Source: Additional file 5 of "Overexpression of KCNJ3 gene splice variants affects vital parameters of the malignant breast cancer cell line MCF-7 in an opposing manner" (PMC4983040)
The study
KCNJ3 encodes GIRK1, a subunit of G-protein activated potassium channels. The authors made human MCF-7 breast cancer cell lines that permanently overexpress GIRK1 splice variants (GIRK1a, GIRK1c or GIRK1d) fused to the fluorescent protein eYFP, and compared several behaviours of these cells in culture.

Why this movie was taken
It belongs to the velocity and motility assay and shows the control line, MCF-7 eYFP, which stably expresses eYFP alone. It is a single panel of transmitted-light greyscale time-lapse from a Zeiss Axiovert 200M cell observer; no fluorescence is shown. The assay lasted 72 h; 217 frames over that time would be about 20 min apart, but the interval is not stated. Coloured marks and lines (green, magenta, blue, cyan, red) appear to be tracks of five individual cells; the paper does not explain the colours. No clock or scale bar is visible.

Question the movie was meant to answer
How do individual control cells move over the observation period, how fast, and how far from their starting positions?

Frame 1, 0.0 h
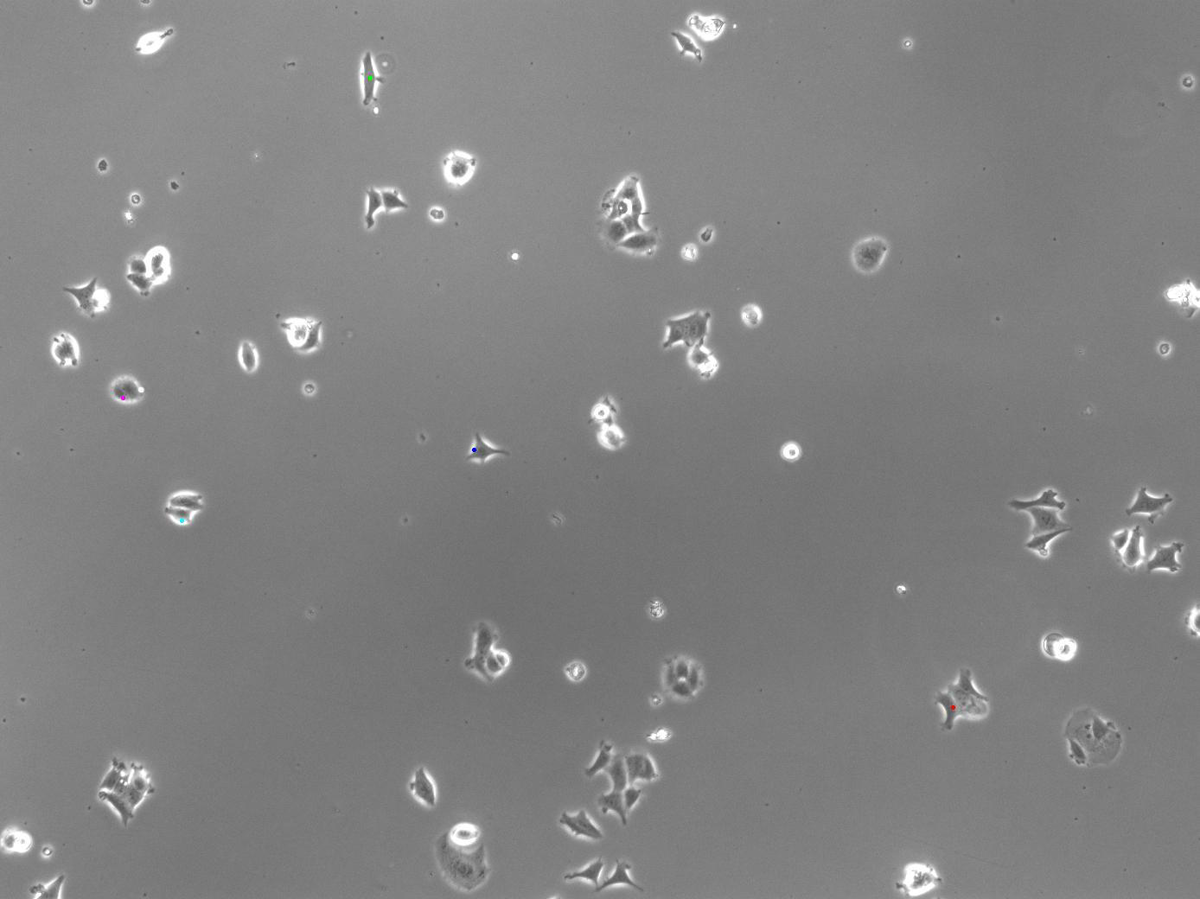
These are MCF-7 cells, a human luminal breast cancer line that keeps much of its epithelial character. In other work, MCF-7 cells hold together through E-cadherin junctions, grow as islands and migrate weakly. To crawl, such a cell pushes out actin-driven protrusions, grips the substrate through integrins and pulls up its rear with actomyosin. This line carries eYFP without GIRK1, so its wandering sets the baseline for the channel-overexpressing lines. The five tracks will test how fast single cells move and whether their steps add up to net displacement or cancel out.

At the start the culture is sparse, with wide free substrate and no confluent sheet to confine the cells. Many cells have already attached and spread, appearing flat and phase-dark with pointed corners, while others are round and phase-bright, so weakly spread, in mitosis or dying; one frame cannot separate these. Cells sit singly, in pairs or in small islands, perhaps sister cells or incompletely separated clumps, and a few are unusually large and flat. The tracked cells sample these conditions: a spindle-shaped cell, a rounded one and an angular one stand alone, while the other two touch neighbours, whose adhesion could restrain or redirect them. No movement can be judged yet.

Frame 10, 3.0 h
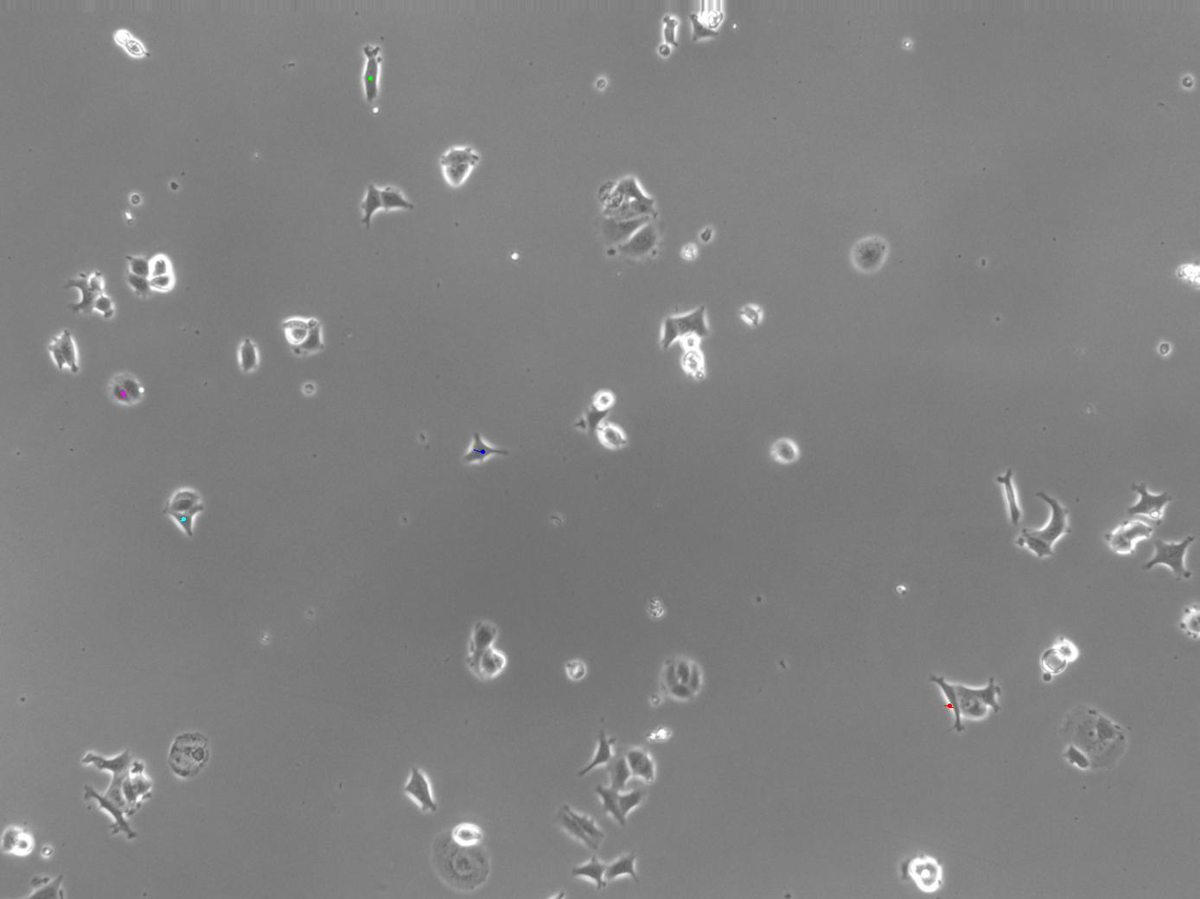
The cells are mostly remodelling their shape while staying in place, as expected when actin-driven protrusion and retraction roughly balance and adhesions hold the body still. All five tracked cells remain close to their starting points. The angular loner keeps its pointed arms, and the rounded one stays compact; the small jumps of its mark within the cell probably reflect manual placement, so they inflate path length more than displacement. One paired cell draws out a point away from its partner, and another narrows into a spindle along its neighbour's flank, both still in contact, so cell-cell adhesion probably restrains them.

That restraint can give way: an untracked cell elongates and detaches from a trio within about two hours, probably because traction on the substrate outpulled its junctions. In the group beside that trio, one cell rounds abruptly by 1.7 h, shows bright internal seams by 2.3 h and is flat again by 3.0 h, a course that fits an early division. An isolated refractile cell broadens and loses brightness late, consistent with spreading. A broad, granular cell appears abruptly beside an island after 2 h, probably settling from the medium or drifting in rather than crawling there.

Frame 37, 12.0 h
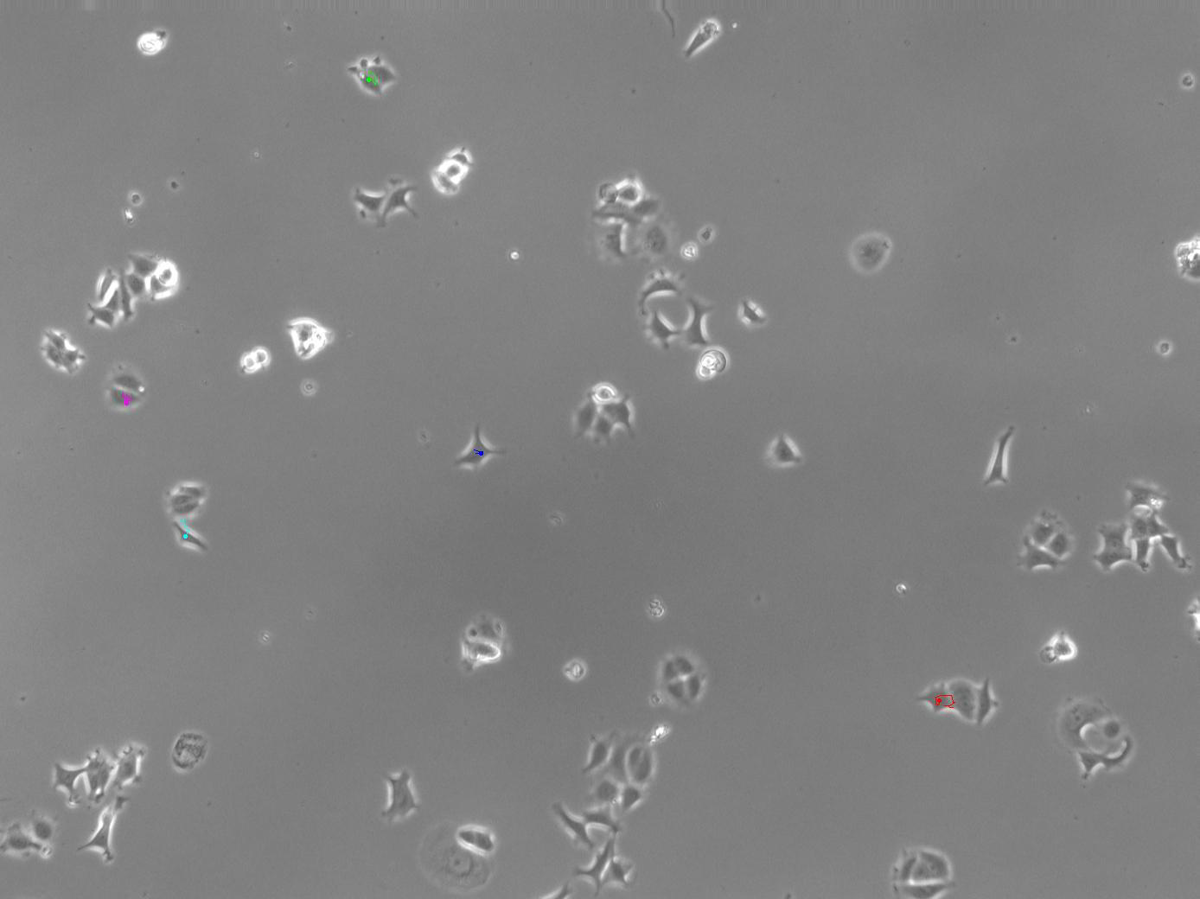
The culture is proliferating while its cells still barely travel, and one tracked cell divides. The green-tracked spindle is round by 8.3 h, pinched into two bodies by 9.0 h and two flat, touching cells by 9.7 h, so rounding, cytokinesis and re-adhesion together take under two hours; its track now follows one daughter. A small, isolated spindle-shaped cell likewise becomes two refractile bodies by 12 h. Near the angular loner, a round cell at 4.7 h cleaves by 5.0 h and gives way to flat neighbouring cells by 6 h. In other work, mitotic MCF-7 cells strengthen their grip on matrix poorly but adhere faster to neighbouring cells [PMC10104879], which fits daughters that stay together.

The angular loner extends and retracts its arms without relocating, and the red-tracked cell shuffles back and forth beside its neighbour, so path outgrows displacement. The cyan-tracked cell stretches away from its partner but stays close. The rounded "loner" now shows a clear internal boundary, so it is probably a tight pair rather than a single cell.

Junctions also remodel: one untracked island opens into a ring around bare substrate, probably by outward traction.

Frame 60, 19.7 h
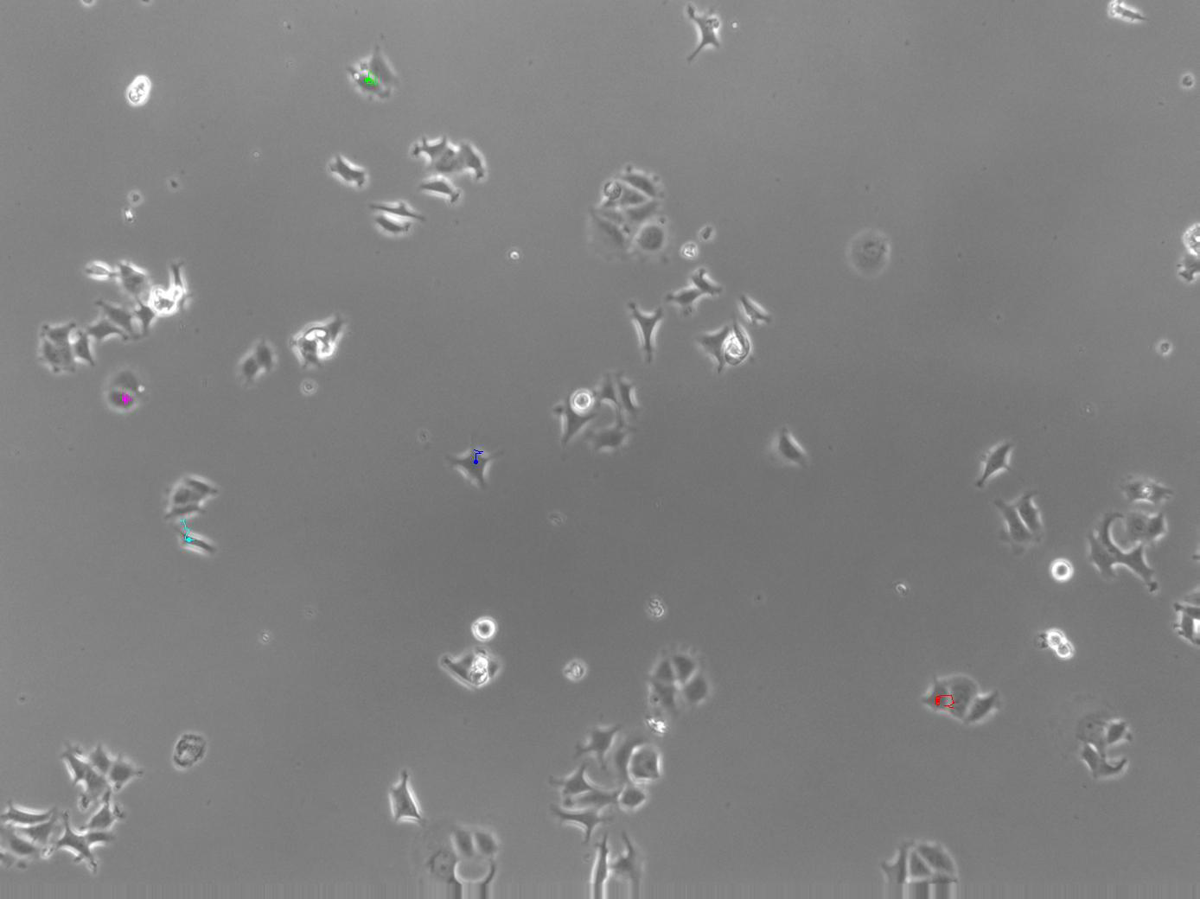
The cells now couple division to scattering: daughters respread quickly, while loosened junctions let untracked cells move apart. The two refractile bodies seen at 12 h flatten by 13.3 h and remain a touching pair, which supports the division inferred earlier. The angular pair nearby pulls apart by 14.7 h. One partner is round at 15.3 h and cleaved by 16.0 h; its daughters then close into one angular outline by 17.0 h, as if pressed tightly together, before parting into two parallel cells by 19.7 h. The other partner rounds by 15.7 h, probably also dividing. The ring-shaped island breaks up; one of its cells is round at 17 h, a doublet by 17.7 h and two spread cells by 18.3 h. Another cell leaves a small island, stretches into a spindle and rounds up between 19.3 and 19.7 h, probably entering mitosis.

The tracked cells travel much less. The magenta pair is static, and the red- and cyan-tracked cells stay beside their neighbours. The angular loner makes a small body shift only after 18.3 h, probably as unequal pull among its arms tips the traction balance. These five tracks may therefore underrepresent the mobility of this culture.

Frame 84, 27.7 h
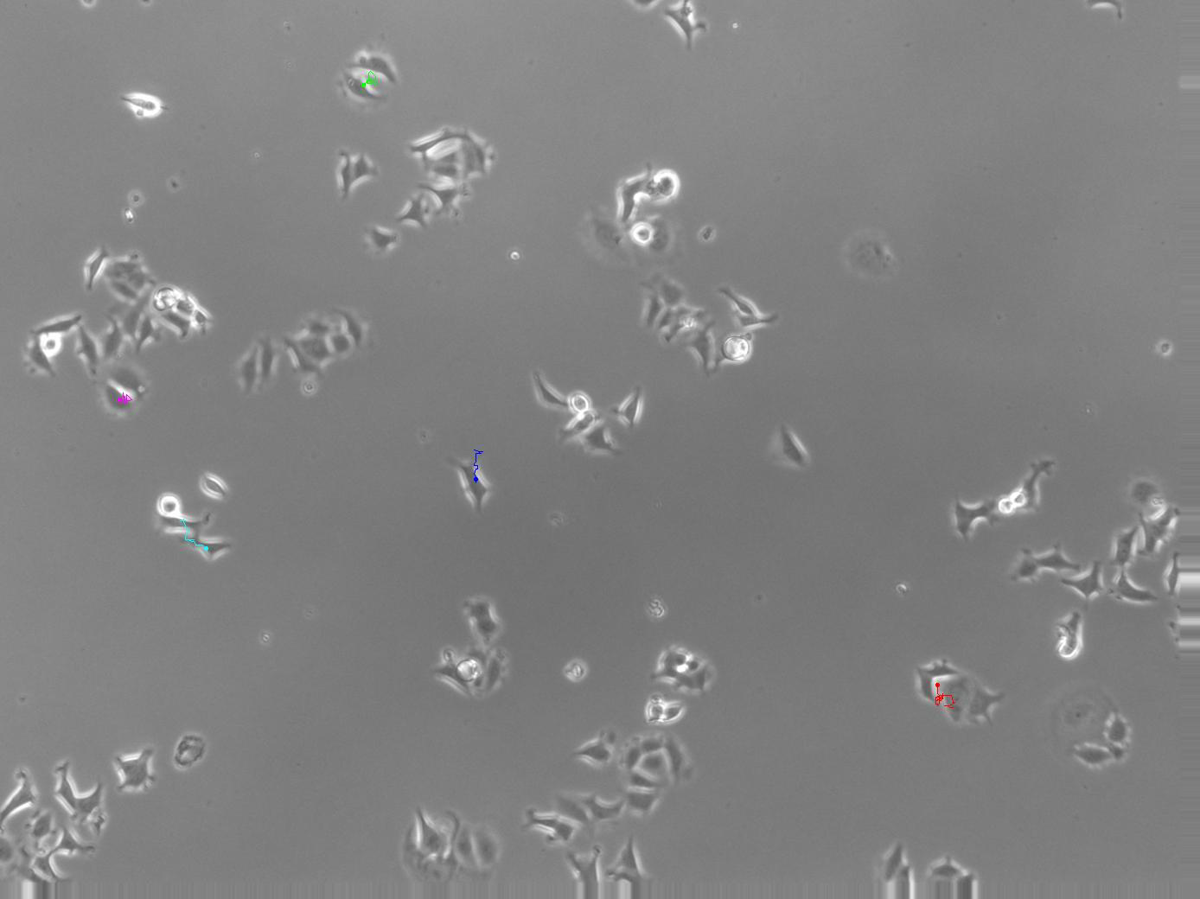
The culture keeps dividing and its islands loosen further, and division again reaches a tracked cell. The red-tracked cell is round by 22.3 h, looks pinched at 23.0 h, closes into one rounded outline by 23.7 h and respreads with pointed edges by 26.3 h; by 27.0 h two cells joined at an angle lie there, so it has divided. Its late track step therefore follows a daughter or the boundary between the two rather than crawling.

Among untracked cells nearby, a round cell cleaves by 20.7 h, regains a single outline and flattens by 22.3 h into an elongated body that looks like two joined cells at 27.7 h. Daughters here evidently stay tightly pressed for hours before they are distinct. The arched island comes apart, and one of its members rounds and then spreads again. A neighbouring trio meets and is drawn into thin bridges by 26.3 h, probably as adhesive contacts resist traction.

The angular loner loses its star shape and becomes a spindle by 25 h while edging along that axis, suggesting its competing arms have given way to one dominant polarity. The cyan-tracked cell advances slightly; the magenta and green pairs do not travel.

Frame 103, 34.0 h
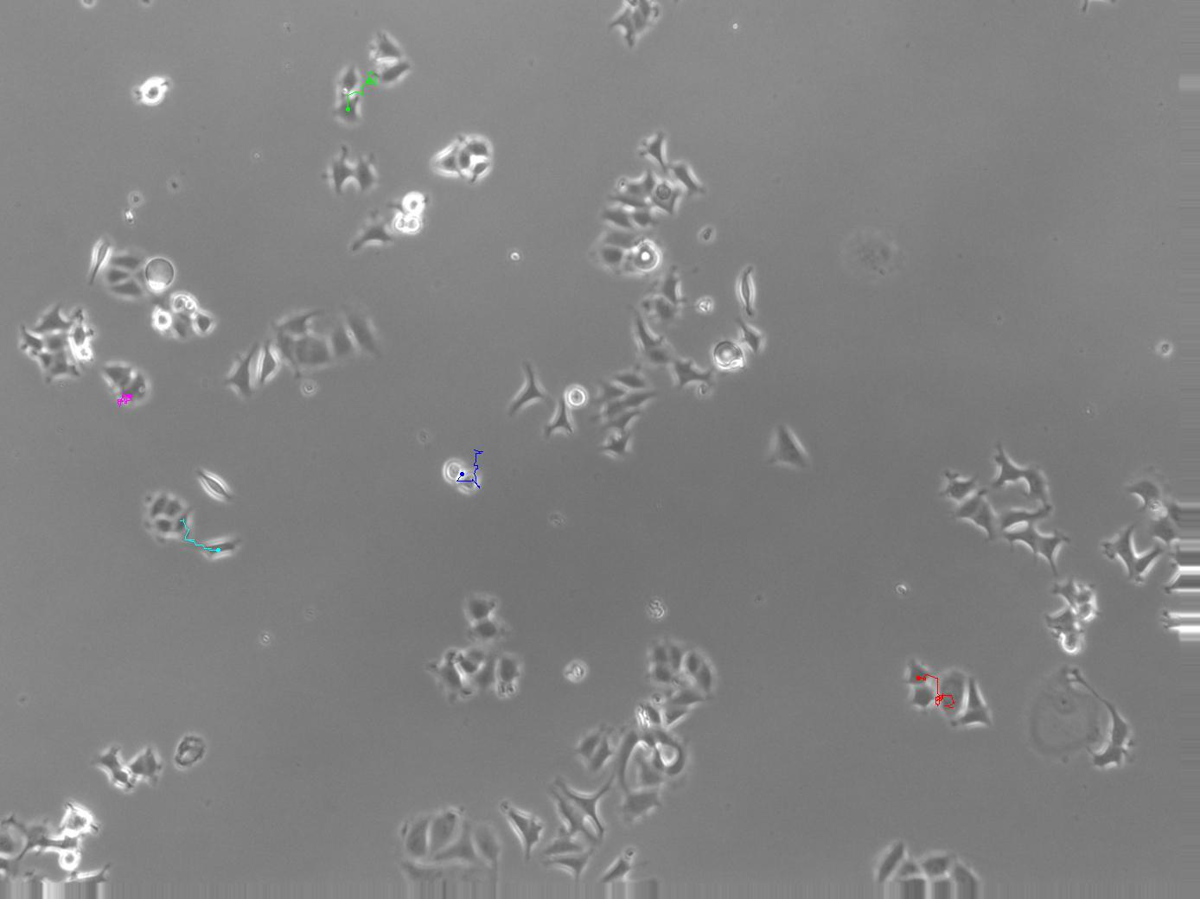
Division now dominates the tracked cells, so much of their new path is mitotic displacement rather than crawling. The angular loner, a spindle at 27.7 h, retracts its ends, is round by 30.0-31.0 h and cleaves by 31.7 h; the two touching bodies flatten only partly. Its earlier spindle shape may therefore have been partly premitotic retraction, not only settled polarity.

In the green-tracked group the two sisters born at 9 h round at 28.7 and 29.7 h and cleave at 29.3 and 30.0 h, leaving four cells in two separated doublets. Their cycles, about 20 to 21 h, thus stay in step to within an hour. In the magenta pair the untracked partner rounds by 28.7 h and cleaves by 29.7 h; the tracked cell follows at 32.7 h and cleaves at 33.0 h. Their cluster stays put, so two divisions add cells and mark jumps without migration. Two small cells lie at the red track.

The cyan-tracked cell barely advances, while its rounded partner's site becomes a compact island. Near the culture's centre, round cells likewise give way to closely packed spread cells, so proliferation rebuilds islands while others loosen.

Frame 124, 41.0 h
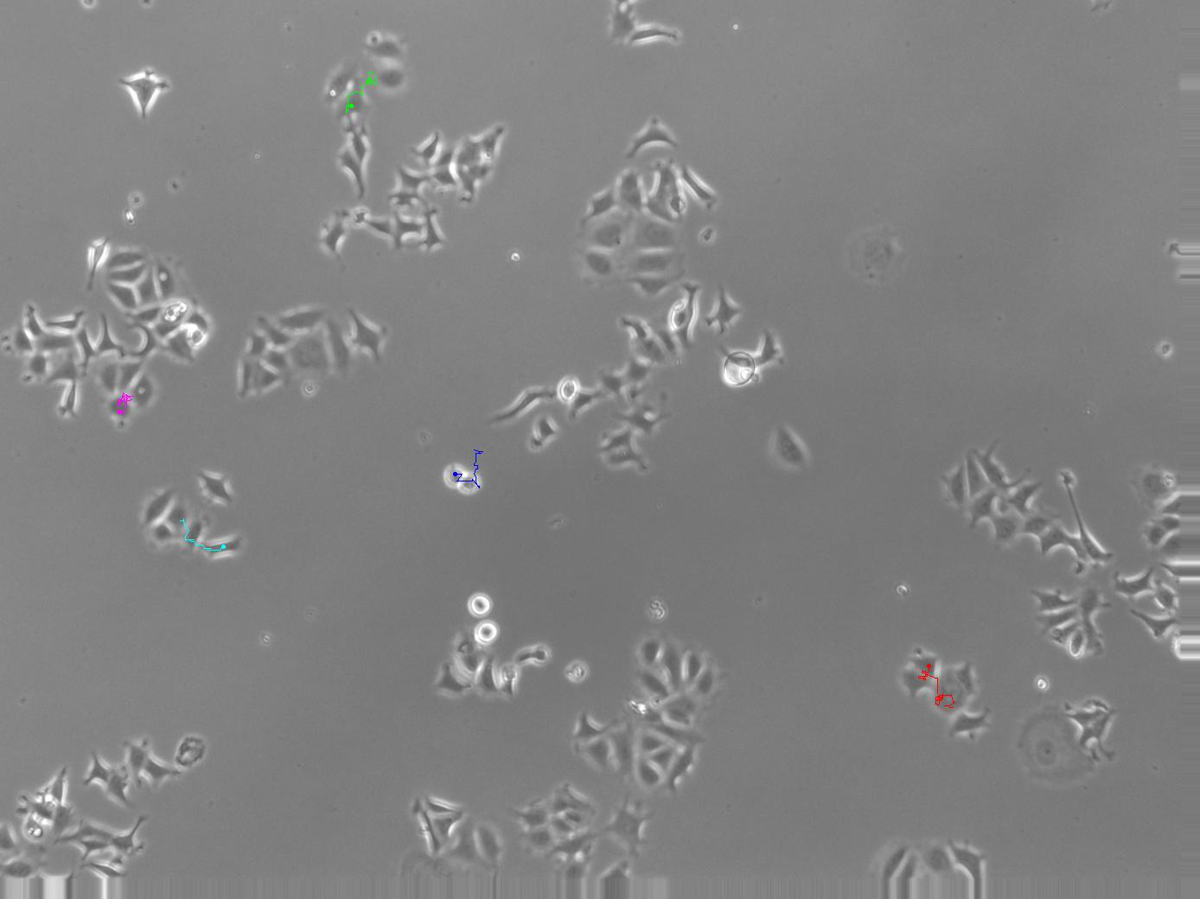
The culture is rebuilding cohesive islands: daughters respread against neighbours and gaps between groups close, probably as protrusions meet and form new junctions. The magenta cluster barely moves, yet spreading neighbours link it to the islands around it. Nearby, one of a spindle pair rounds at 35.0 h and its partner by 36.3 h; by 38.7 h several small cells occupy that side of the island, probably their progeny. In the island beyond the blue track, one cell rounds at 38.3 h and cleaves by 39.0 h, and its daughters pull apart by 40.7 h; a touching pair then rounds within about an hour by 41.0 h.

The giant flat cell beside the red track briefly fails to hold its spread state: its margin is indented at 35.0 h, the cell is bent into an arc around bare substrate by 36.3 h, and it is broad again by 41.0 h. Local adhesion loss under actomyosin tension, followed by renewed spreading, is probable.

The blue doublet is the exception among daughters: it stays round about nine hours after cleaving, whereas others flatten within a few, so failed adhesion or early death is possible. The cyan-tracked cell holds position while an island cell reaches toward it. A large spherical body on the uppermost left island shrinks steadily, probably a draining vacuole or fluid-filled blister.

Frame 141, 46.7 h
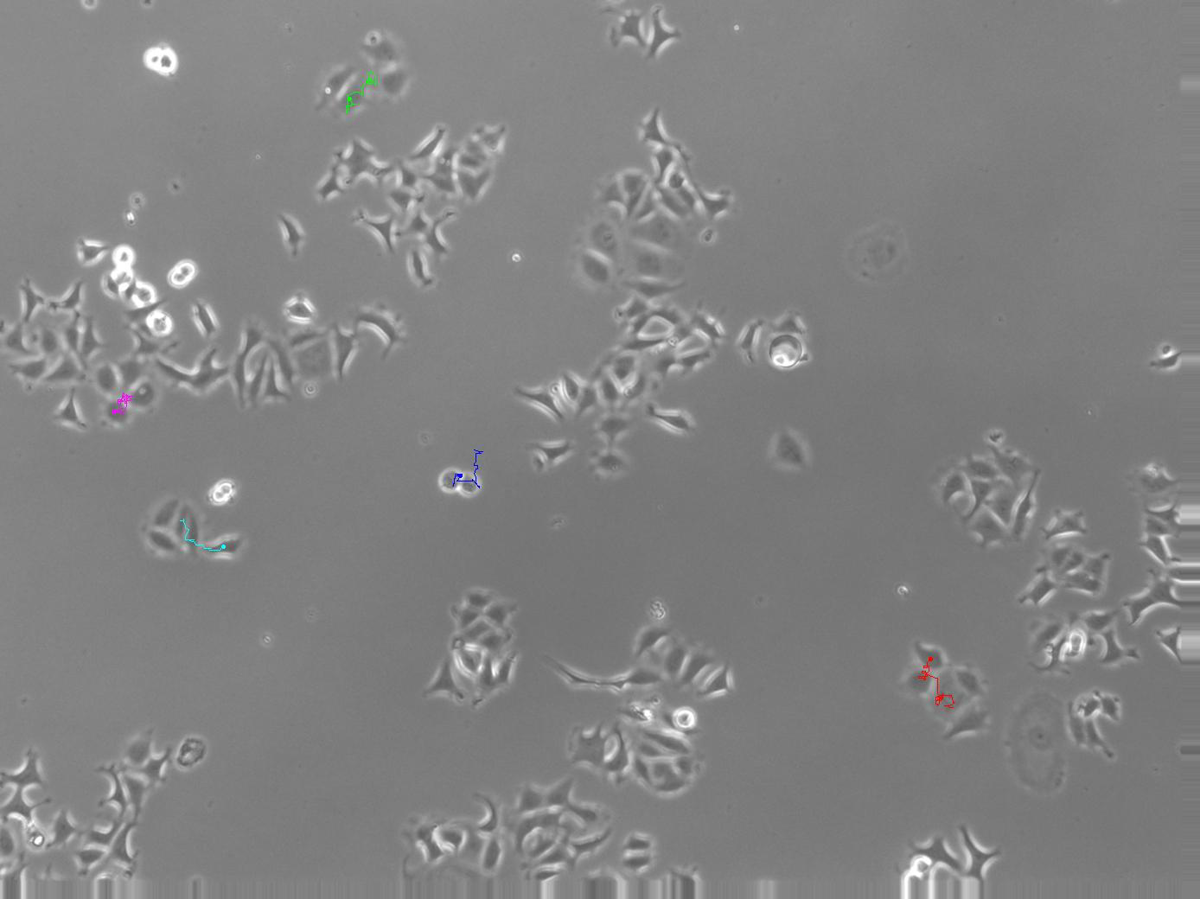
The culture enters a burst of partly synchronous division, which can scatter daughters or feed them into islands. On the uppermost left island, several neighbours that are spread at 45.7 h are round and refractile by 46.7 h, with paired bodies among them. They are probably clonal relatives still near the same cell-cycle phase, though a local loss of adhesion could also contribute.

Beside the cyan track, an untracked cell still spread at 45.3 h is round at 45.7 h and cleaved by 46.3 h, so rounding and cleavage take about one hour. Below the green track, one round cell at 43.0 h yields daughters that stretch into joined spindles and part by 45.3 h, while another is a doublet at 43.7 h and respreads into the nearby island. The two left-hand islands now touch through outstretched cells.

The tracked cells barely travel. The blue doublet remains round nearly 15 h after cleaving, further favouring failed adhesion or lost viability over delayed respreading.

